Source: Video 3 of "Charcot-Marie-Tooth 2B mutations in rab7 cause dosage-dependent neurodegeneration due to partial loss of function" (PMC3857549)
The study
The authors compare normal Rab7, a small GTPase of the endosomal system, with disease-associated and other mutant versions in fly sensory and motor neurons, using imaging, electrophysiology and rescue experiments.

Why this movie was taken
It is the wild-type Rab7 example, filmed in the eye, in a set of live recordings that also covers mutant Rab7 proteins and photoreceptor terminals. Pupal eye-brain complexes were dissected at about 20–30% of pupal development and kept alive in culture medium under agarose. Green is Venus-tagged wild-type Rab7; red is spin-RFP, spinster, used as a lysosomal marker. Single panel. Confocal imaging with a 63x glycerol lens; the methods give 30 s between time points and voxels of 0.096 × 0.096 × 0.5 µm. Analysis used 5 min intervals, but the length of this movie is not stated. No clock or scale bar is visible in the first and last frames. The white arrow was added by the authors; the caption does not say what it marks.

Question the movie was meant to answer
How do compartments marked by wild-type Rab7 behave over time, and how does their label relate to the lysosomal marker?

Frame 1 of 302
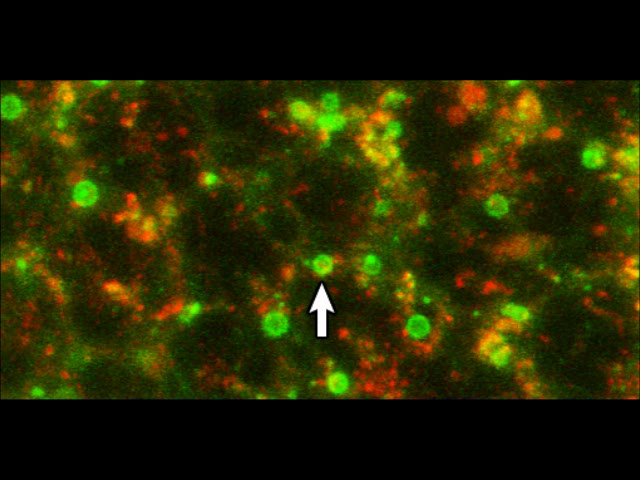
Cells of the developing eye, probably including young photoreceptors, are sorting endocytosed membrane for degradation, and in this first frame they hold endolysosomal compartments of several identities side by side. Rab7 is known from other work to cycle between a cytosolic GDP-bound form and a GTP-bound form on late endosomal membrane, where it recruits effectors such as the HOPS tethering complex and so promotes fusion with lysosomes. Spinster is a membrane protein of late endosomes and lysosomes, so spin-RFP reports degradative membrane. Following both asks whether wild-type Rab7 stays on a compartment, leaves it, or comes to share it with Spinster.

At the start, Venus-Rab7 coats large round compartments, several with a brighter rim than lumen, as expected for a protein on the limiting membrane. Many of these carry little Spinster and are probably late endosomes that have not yet gained much lysosomal membrane. Spinster also marks many smaller bodies with little Rab7, while clusters carrying both may be fused hybrids or merely compartments packed too closely to resolve. The arrowed compartment has a Rab7 rim around some Spinster signal, which could be internalised membrane or part of a neighbour. Faint diffuse Rab7 may be the cytosolic pool. One frame cannot show fusion or exchange.

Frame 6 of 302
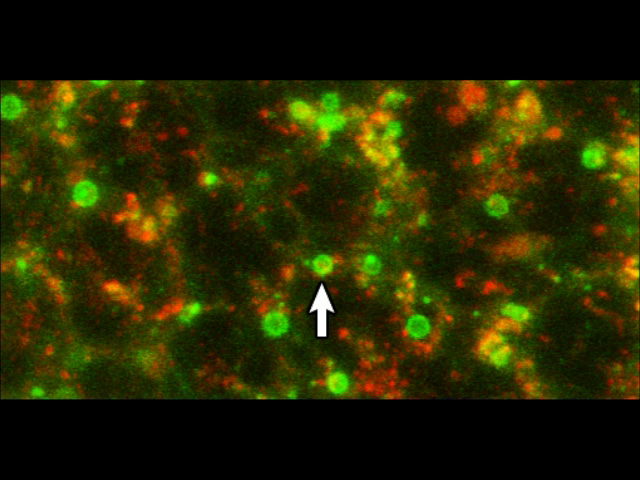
The endolysosomal compartments show no change over this interval: the arrowed compartment keeps its Rab7 rim around Spinster signal, and the large Rab7-coated endosomes and the smallest Spinster bodies all stay in place. Even the fine background grain looks the same, so the opening frames probably repeat a single time point. The stillness is therefore not evidence that Rab7 is stably bound or that transport has stopped. Small late endosomes and lysosomes in living cells would usually shift at least slightly over 30 s, and Rab7 exchange between membrane and cytosol could continue unseen even with constant rim brightness. Whether the Rab7 compartments acquire Spinster, fuse with their neighbours or lose Rab7 remains open.

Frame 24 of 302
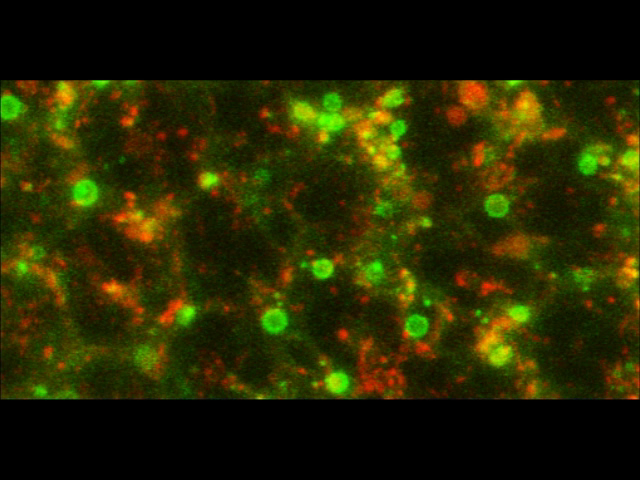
The living endolysosomal system now shows two kinds of behaviour: large Rab7 endosomes hold their positions and their coats, while the smaller Spinster bodies around them rearrange. This movement supports reading the earlier stillness as a repeated frame. Large endosomes are probably held back by crowding and drag, whereas small carriers can be moved by motors or by diffusion.

The compartment that was arrowed keeps its Rab7 rim, but the Spinster signal inside looks weaker relative to Rab7. Spinster membrane could have redistributed, or a neighbouring lysosome or the focal plane could have shifted, so this is not yet loss of lysosomal membrane. To its right, an endosome retains a bright Rab7 patch on one side, either a membrane domain or a small docked vesicle. The large Rab7 ring below still has a Spinster body against its edge, yet its interior remains nearly free of Spinster: contact alone has not produced visible mixing.

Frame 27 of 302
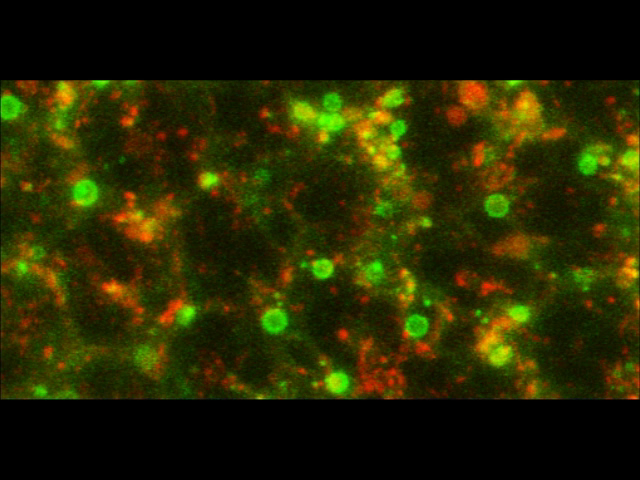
The endolysosomal system shows no visible change here: Rab7 rims, Spinster bodies and even the smallest Rab7 puncta, which should be the most mobile, all keep their places and brightness. The background grain is also unchanged, so this is probably one time point held over several movie frames. Such holding therefore seems not to be confined to the opening, and frame count cannot be turned directly into minutes of trafficking.

The biology stays as it was at the last note, with Rab7 and Spinster overlapping to different degrees on neighbouring compartments. Toward the lower right, one large Rab7 body carries substantial Spinster signal beside a Spinster-rich cluster, while the isolated Rab7 ring above it has little. These could be successive stages of endosome-to-lysosome maturation, but overlap in depth could also mix the labels, and no compartment has yet been seen to pass from one state to the other.

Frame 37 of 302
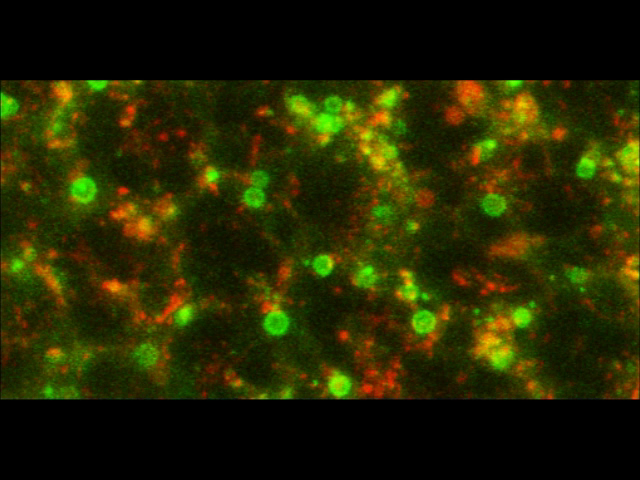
The late-endosome population is being rearranged by transport, but no fusion is visible. Beside the dark central area, a faint Rab7 compartment sharpens into a ring, and a second, brighter ring then appears against it. Its arrival at full size with a complete coat suggests that an existing endosome moved in from another depth, rather than new Rab7 recruitment or growth. The two rings stay distinct through several images, so they may be tethered, perhaps through Rab7 effectors such as HOPS, or simply crowded together. Elsewhere, a Rab7 body appears beside a Spinster body at upper right, while one near the upper cluster fades, probably because it left the focal plane.

The formerly arrowed compartment keeps its Rab7 rim, with Spinster now mostly along its right edge. This favours a docked lysosome or a membrane patch over fully mixed membrane. The large ring at lower right shifts toward neighbouring Spinster membrane and shows slightly more Spinster inside, possibly early acquisition, although overlap in depth could do the same.

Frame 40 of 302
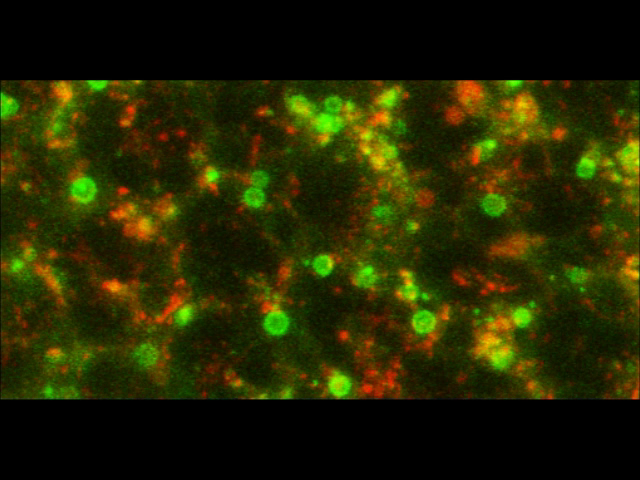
The endolysosomal system shows no visible change: the paired Rab7 rings, the large Rab7 endosomes and the small Spinster bodies all keep their places and label, and the background grain repeats too, so this is probably another held time point. That weakens one point in my last note: the two rings staying distinct over several images may cover very few real time points, so it says little about how long they have been in contact or whether they are tethered.

The held image does show that Spinster membrane is not only vesicular. To the left of the large Rab7 ring, an elongated Spinster-rich structure lies along a Rab7 body. It could be a tubular lysosome, as described in other cells, or a row of small lysosomes too close to resolve. The large ring itself still has Spinster membrane against its upper edge and little inside, so mixing remains undemonstrated.

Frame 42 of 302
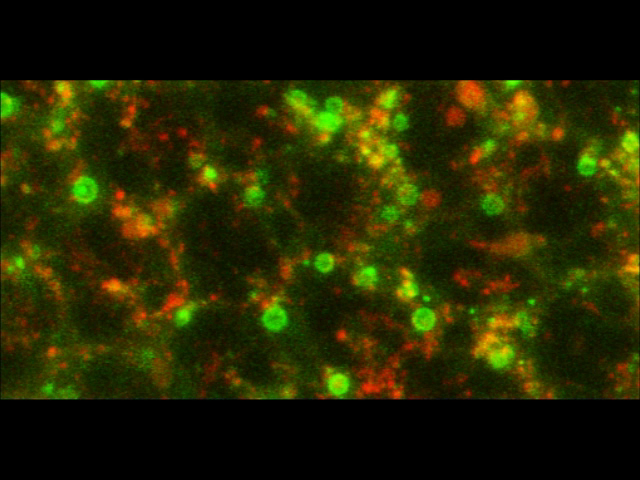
The endolysosomal system has moved to a new time point, and its compartments turn over unevenly in the imaged plane, with still no visible fusion. The paired Rab7 rings beside the dark central area both dim, the upper almost to nothing, while two Rab7 rings sharpen along the upper cluster, one against a Spinster body. Gains alongside losses argue against bleaching and fit endosomes moving in depth, or a small focus shift. Rab7 release cannot be excluded where a body at far right breaks into faint patches, but the largest endosomes keep their coats.

Spinster membrane also changes shape. The broad Spinster body at right now has a thin, Spinster-rich extension on its left, either a tubule drawn out, probably by motors, or a small lysosome aligned with it. The elongated structure left of the large Rab7 ring is more compact, so it is mobile. That large ring still touches Spinster membrane without visible mixing.

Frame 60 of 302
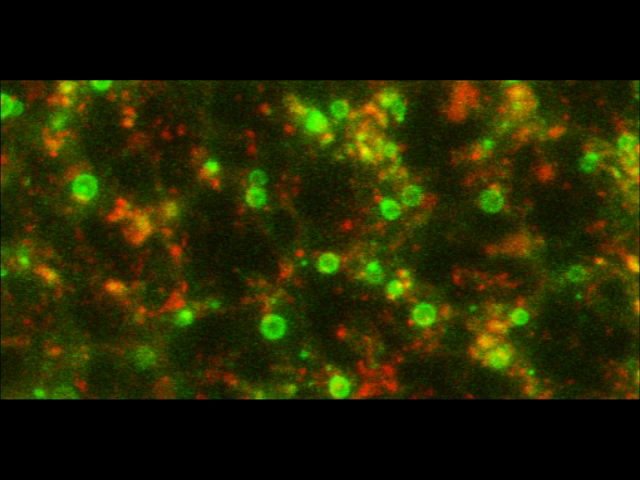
The late endosomes keep their Rab7 coats while moving in and out of contact with neighbours, and I see no Rab7 endosome fusing. The paired rings beside the dark central area regain their label and stay separate through several changed images. Below the upper cluster, the two Rab7 rings become bright, full-size rings in contact with each other, the right one also against a Spinster body, without label mixing. The Rab7 body beside the lower-right cluster appears, vanishes and returns. Such reversals fit movement in depth better than Rab7 leaving the membrane.

The formerly arrowed endosome keeps its rim and some Spinster, with a small Rab7 vesicle close on its left throughout, perhaps tethered but not absorbed. At the large Rab7 ring below, the Spinster membrane on the upper edge thins, yet a Spinster spot still sits on the rim and the interior stays nearly Spinster-free, so the contact goes on without detectable mixing.

Spinster membrane remodels more. The broad body's thin extension draws back to a shorter, blunter one, as in partial retraction or departure of an aligned lysosome. At upper right, two Spinster bodies become one irregular patch, a possible lysosome fusion, though overlap could look the same.

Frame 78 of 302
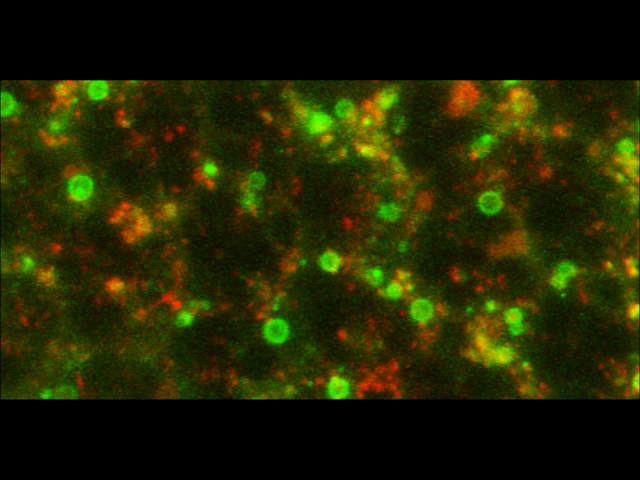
The late endosomes keep forming contacts, and the clearest one is a new Rab7 pair. Beside the lower-right cluster, a second Rab7 compartment appears against the lower edge of a Rab7 endosome, and the two stay joined but separately outlined. By now the upper one also carries some Spinster signal. This could be docking before homotypic fusion, but fusion would need the two outlines to become one, and the Spinster could come from the adjacent lysosomal cluster. To the right, a faint Rab7 ring gives way to a brighter two-lobed body, probably another endosome arriving from a different depth.

Elsewhere, the two rings below the upper cluster change out of step: one dims and recovers while the other is bright, and by now that other has gone and the first is only a patch. Independent movement in depth explains this better than loss of Rab7. The large Rab7 ring remains nearly Spinster-free, while the formerly arrowed endosome gains Spinster over its right side, a docked lysosome or shared membrane.

Spinster membrane keeps remodelling: an elongated row breaks into separate bodies, as expected from tubule fission or dispersal of clustered lysosomes. The broad Spinster body still carries a short, blunt extension, so it has not fully rounded up.

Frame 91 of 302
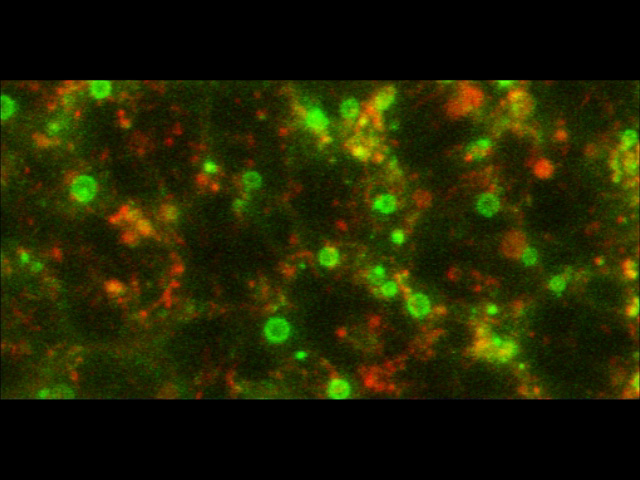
The lysosomal membrane remodels most here, partly by tubulation. On the left, a short, bent Spinster structure extends into a long, curved tubule that looks continuous, then becomes beaded and gapped. Motor-driven extension followed by fission is likely, though part of the tubule may have tilted out of focus. In living fly muscle, Spinster-labelled lysosomal tubules are known to extend, retract and divide in this way (PMC4574298).

The broad Spinster body at right draws in its extension and rounds up. A Rab7 ring then appears against its lower edge and brightens while the two labels stay largely separate. This is a good candidate for endosome-lysosome docking, perhaps HOPS-mediated, but without visible content or membrane mixing.

The Rab7 pair beside the lower-right cluster blurs and disappears without its outlines merging, so it probably left the focal plane rather than fused. Meanwhile, a patchy Rab7 body below the upper cluster sharpens into a ring, and a smaller one beneath it brightens; arrival from depth is likelier than new recruitment. The largest endosomes keep their Rab7 coats.

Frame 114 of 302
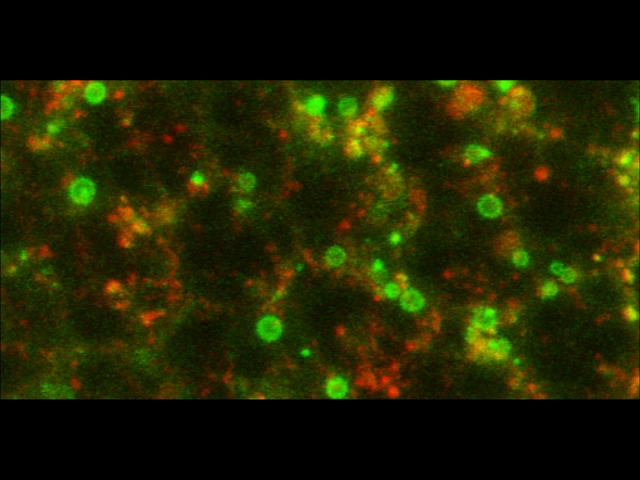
Late endosomes keep meeting lysosomes and each other here, and one contact may now be exchanging membrane. The Rab7 ring docked on the broad Spinster body at right stays attached throughout; late in the interval, Spinster signal appears on the ring's side facing that body, which looks smaller and dimmer. Partial, "kiss-and-run" fusion could do this, but so could overlap as the lysosome tilts out of focus. Further right, a single Rab7 endosome gains a second and then a third neighbour, which suggests clustering or tethering.

The formerly arrowed endosome loses most of its inner Spinster, which now lies as separate bodies beside it, and then dims to about two thirds of its Rab7 signal while the two large endosomes on the left hold theirs. Parting from a lysosome and then drifting in depth is likeliest.

At the lower-right cluster, a bright Rab7 punctum and a nearby faint ring are succeeded by one large Rab7 compartment. That could be homotypic fusion, although no joining was seen. The endosome below the upper cluster dims beside a second faint ring, and both disappear, probably in depth.

The long Spinster tubule on the left breaks into dim fragments, supporting fission or loss from the plane.

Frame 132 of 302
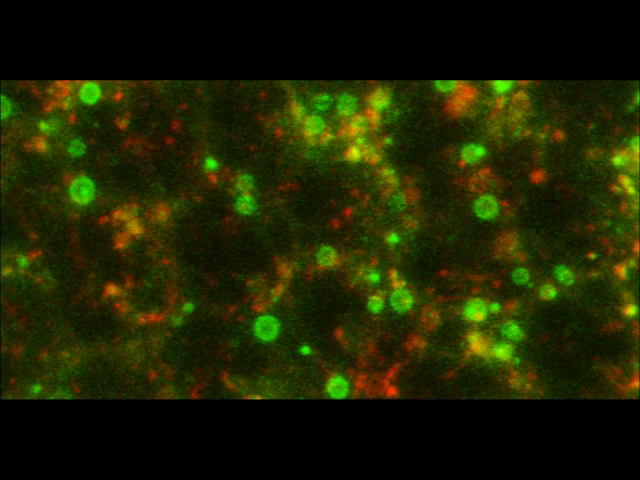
The late endosomes show here that contact with a lysosome can be reversible. The Rab7 ring docked on the broad Spinster body moves away; a tapering Spinster bridge spans the gap briefly, then breaks, leaving a Rab7 ring with almost no Spinster. The Spinster I saw on its facing side was therefore probably overlap, or membrane given back on parting, rather than lasting fusion.

To its right, two touching Rab7 endosomes draw closer into one elongated outline that still looks two-lobed. This could be the start of homotypic fusion, but one endosome sliding behind the other fits as well. At the lower-right cluster, a bulge on the large Rab7 compartment separates as a punctum, so it was either a docked vesicle or a bud, which weakens my earlier fusion suggestion there. A small central Rab7 endosome parts from its larger neighbour and shows more Spinster, possibly early acquisition.

The formerly arrowed endosome dims further, then partly recovers its Rab7, now with Spinster over much of its lower part. Return towards focus beside a lysosome, or membrane acquired from it, would look alike. The two largest endosomes on the left keep their coats.

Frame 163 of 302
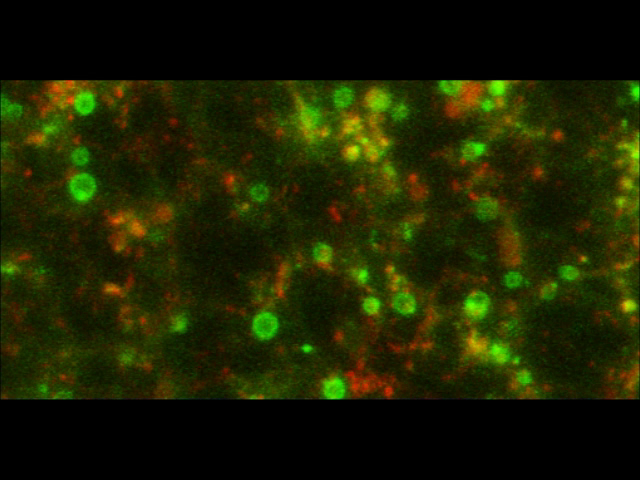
The formerly arrowed late endosome now shows a possible membrane exchange. Its Rab7 rim dims while a Spinster-rich group lies against its lower edge; the rim then brightens again and the two labels overlap across the endosome for the rest of the interval. Acquisition of Spinster through the contact would do this, though a lysosome in line with the endosome in depth could too.

At the lower-right cluster, the Rab7 punctum that had separated from the large Rab7 compartment touches it again and is no longer seen apart. The compartment stays oval for several images, then rounds into a clear ring, as expected when fused membranes relax, although the punctum could have slipped out of plane. Spinster stays concentrated at its lower side. The elongated Rab7 outline farther right stays elongated through most of the interval; a completed fusion would be expected to round up sooner, so two overlapping endosomes remain likely.

The smaller Rab7 endosome beside the large ring left of that cluster ends with clearer, though fluctuating, Spinster inside.

The large Rab7 ring above the broad Spinster body dims abruptly at the end, whereas a fainter ring below fades and recovers; movement in depth is likeliest. The Spinster body elongates, and the curved Spinster row on the left disperses.

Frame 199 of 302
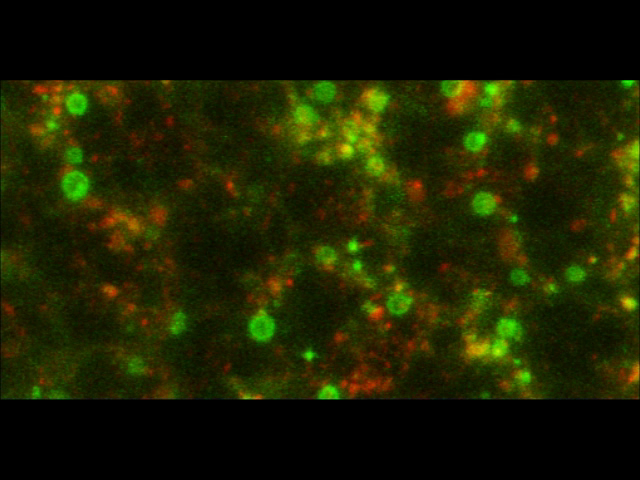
A small late endosome may be maturing here while in contact with a lysosome. Beside the large Rab7 ring left of the lower-right cluster, a Spinster body comes up against the smaller Rab7 endosome and stays there as the Rab7 signal shrinks to a faint patch. Rab7 release after lysosome contact would look like this, but the labels stay mostly side by side, and sinking out of focus could too. The formerly arrowed endosome also dims and only partly recovers, with its Spinster still present.

The fusion candidate at the lower-right cluster fades in steps to speckle. A bright Rab7 endosome meanwhile appears beside it and settles against the cluster; its place already held faint label, so it probably rose from depth rather than budded. The elongated outline farther right shows a bright ring with a second, fainter lobe again partway through, which favours two overlapping endosomes over a completed fusion.

The large ring above the broad Spinster body regains its coat, so its earlier dimming was probably movement in depth, not lasting Rab7 loss. A Rab7 punctum lies at its lower right late in the interval, either a bud or a passing vesicle. The two large endosomes on the left keep their coats.

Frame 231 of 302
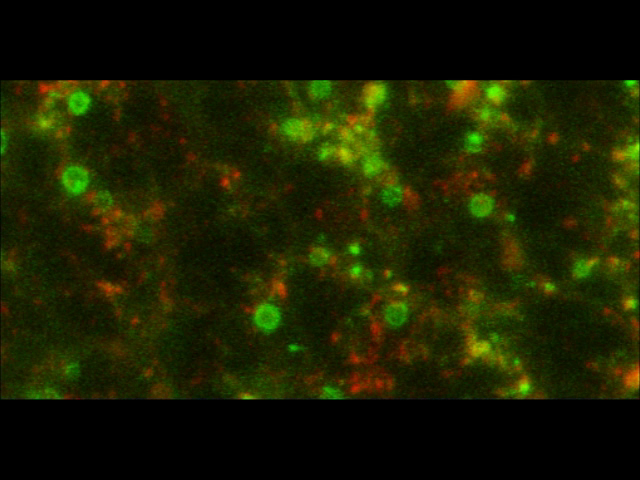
A large late endosome now suggests that much of the Spinster seen in it belonged to a neighbour. In the large Rab7 ring left of the lower-right cluster, Spinster flecks lie inside the rim at first, then sit over its upper part; the endosome then shifts downward, leaving a Spinster-rich body above and an interior almost free of Spinster. Overlap that ended when the two parted is likeliest, though export of Spinster membrane or a changed focal depth could look similar.

To its left, the lysosome beside the faint Rab7 patch stretches downward and separates. The patch persists through most of this and only later becomes hard to see, which weakens my earlier suggestion of maturation by Rab7 release. The formerly arrowed endosome is still a complete but fainter Rab7 ring, with a Spinster body against its lower right.

Below the upper cluster, a Rab7 ring brightens gradually beside a Spinster body, then dims. Its faint outline was already near full size, so movement in depth is likelier than recruitment and release. The two labels stay side by side, without visible fusion. Two Rab7 endosomes at the lower-right cluster vanish after one breaks up and briefly regains a ring, again fitting depth. The two largest endosomes on the left keep their coats.

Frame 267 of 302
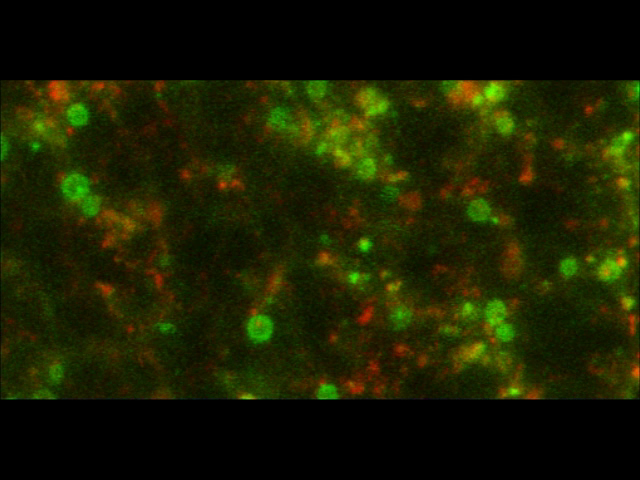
The formerly arrowed late endosome gives the best candidate for maturation here. Spinster patches gather on opposite sides of its fading Rab7 ring, and within a few time points the outline gives way to a compact Spinster-rich body with weak Rab7 in the same place. Other large Rab7 endosomes keep their label meanwhile, so bleaching or a general focus shift is not enough. In other cells, Rab7 is removed from selected late endosomal membranes (PMC7073467); here a lysosome could instead have replaced an endosome that sank from view.

At far right, a full-size Rab7 endosome appears beneath Spinster membrane, probably from depth, and Spinster inside it rises while Rab7 stays strong: acquisition without Rab7 loss, or overlap. Its neighbour moves away with little Spinster.

Elsewhere, endosomes gather. On the left, a small Rab7 endosome moves against the larger ring; at the lower-right cluster, one appears and then a second beneath it. Both pairs keep separate outlines.

Above the lower-left large Rab7 endosome, the Spinster body becomes a long, thin tubule pointing at it, and a Spinster spot lies inside the rim. Another tubule briefly reaches the large ring above the broad Spinster body and is gone in the next image. The Rab7 punctum there now touches that ring.

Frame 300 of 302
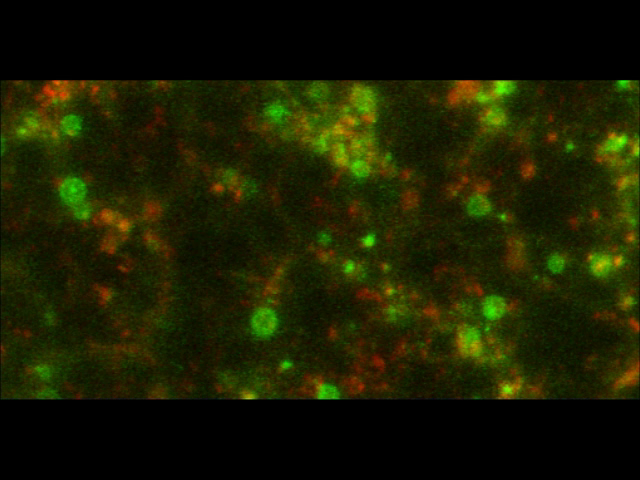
The late endosomes show at the close that contact need not end in fusion. The Rab7 pair at the lower-right cluster parts: the lower endosome elongates, moves away from its partner and ends as a broader patch against Spinster-rich membrane, perhaps docked there, though overlap could account for the shared signal. The left pair remains joined with separate outlines, its smaller member dimming.

At far right, the Spinster inside the Rab7 endosome strengthens and stays central as the endosome shifts, while a separate Spinster body parts from its edge. This favours a real association over chance overlap; internalised and shared membrane remain indistinguishable.

Where the formerly arrowed endosome was, the Spinster-rich body dims and breaks into small pieces with little Rab7, so no lasting lysosome is left in view. The large ring left of the lower-right cluster loses its outline to diffuse Rab7 speckle, through depth, Rab7 loss or disassembly.

The punctum by the large ring above the broad Spinster body moves off and comes back close, so neither absorption nor budding is supported; that body briefly extends toward it, then retracts. The lower-left endosome keeps its coat and its Spinster tubule, without filling. Overall, Rab7 persists on some large endosomes and not others, and Spinster is only partly shared.

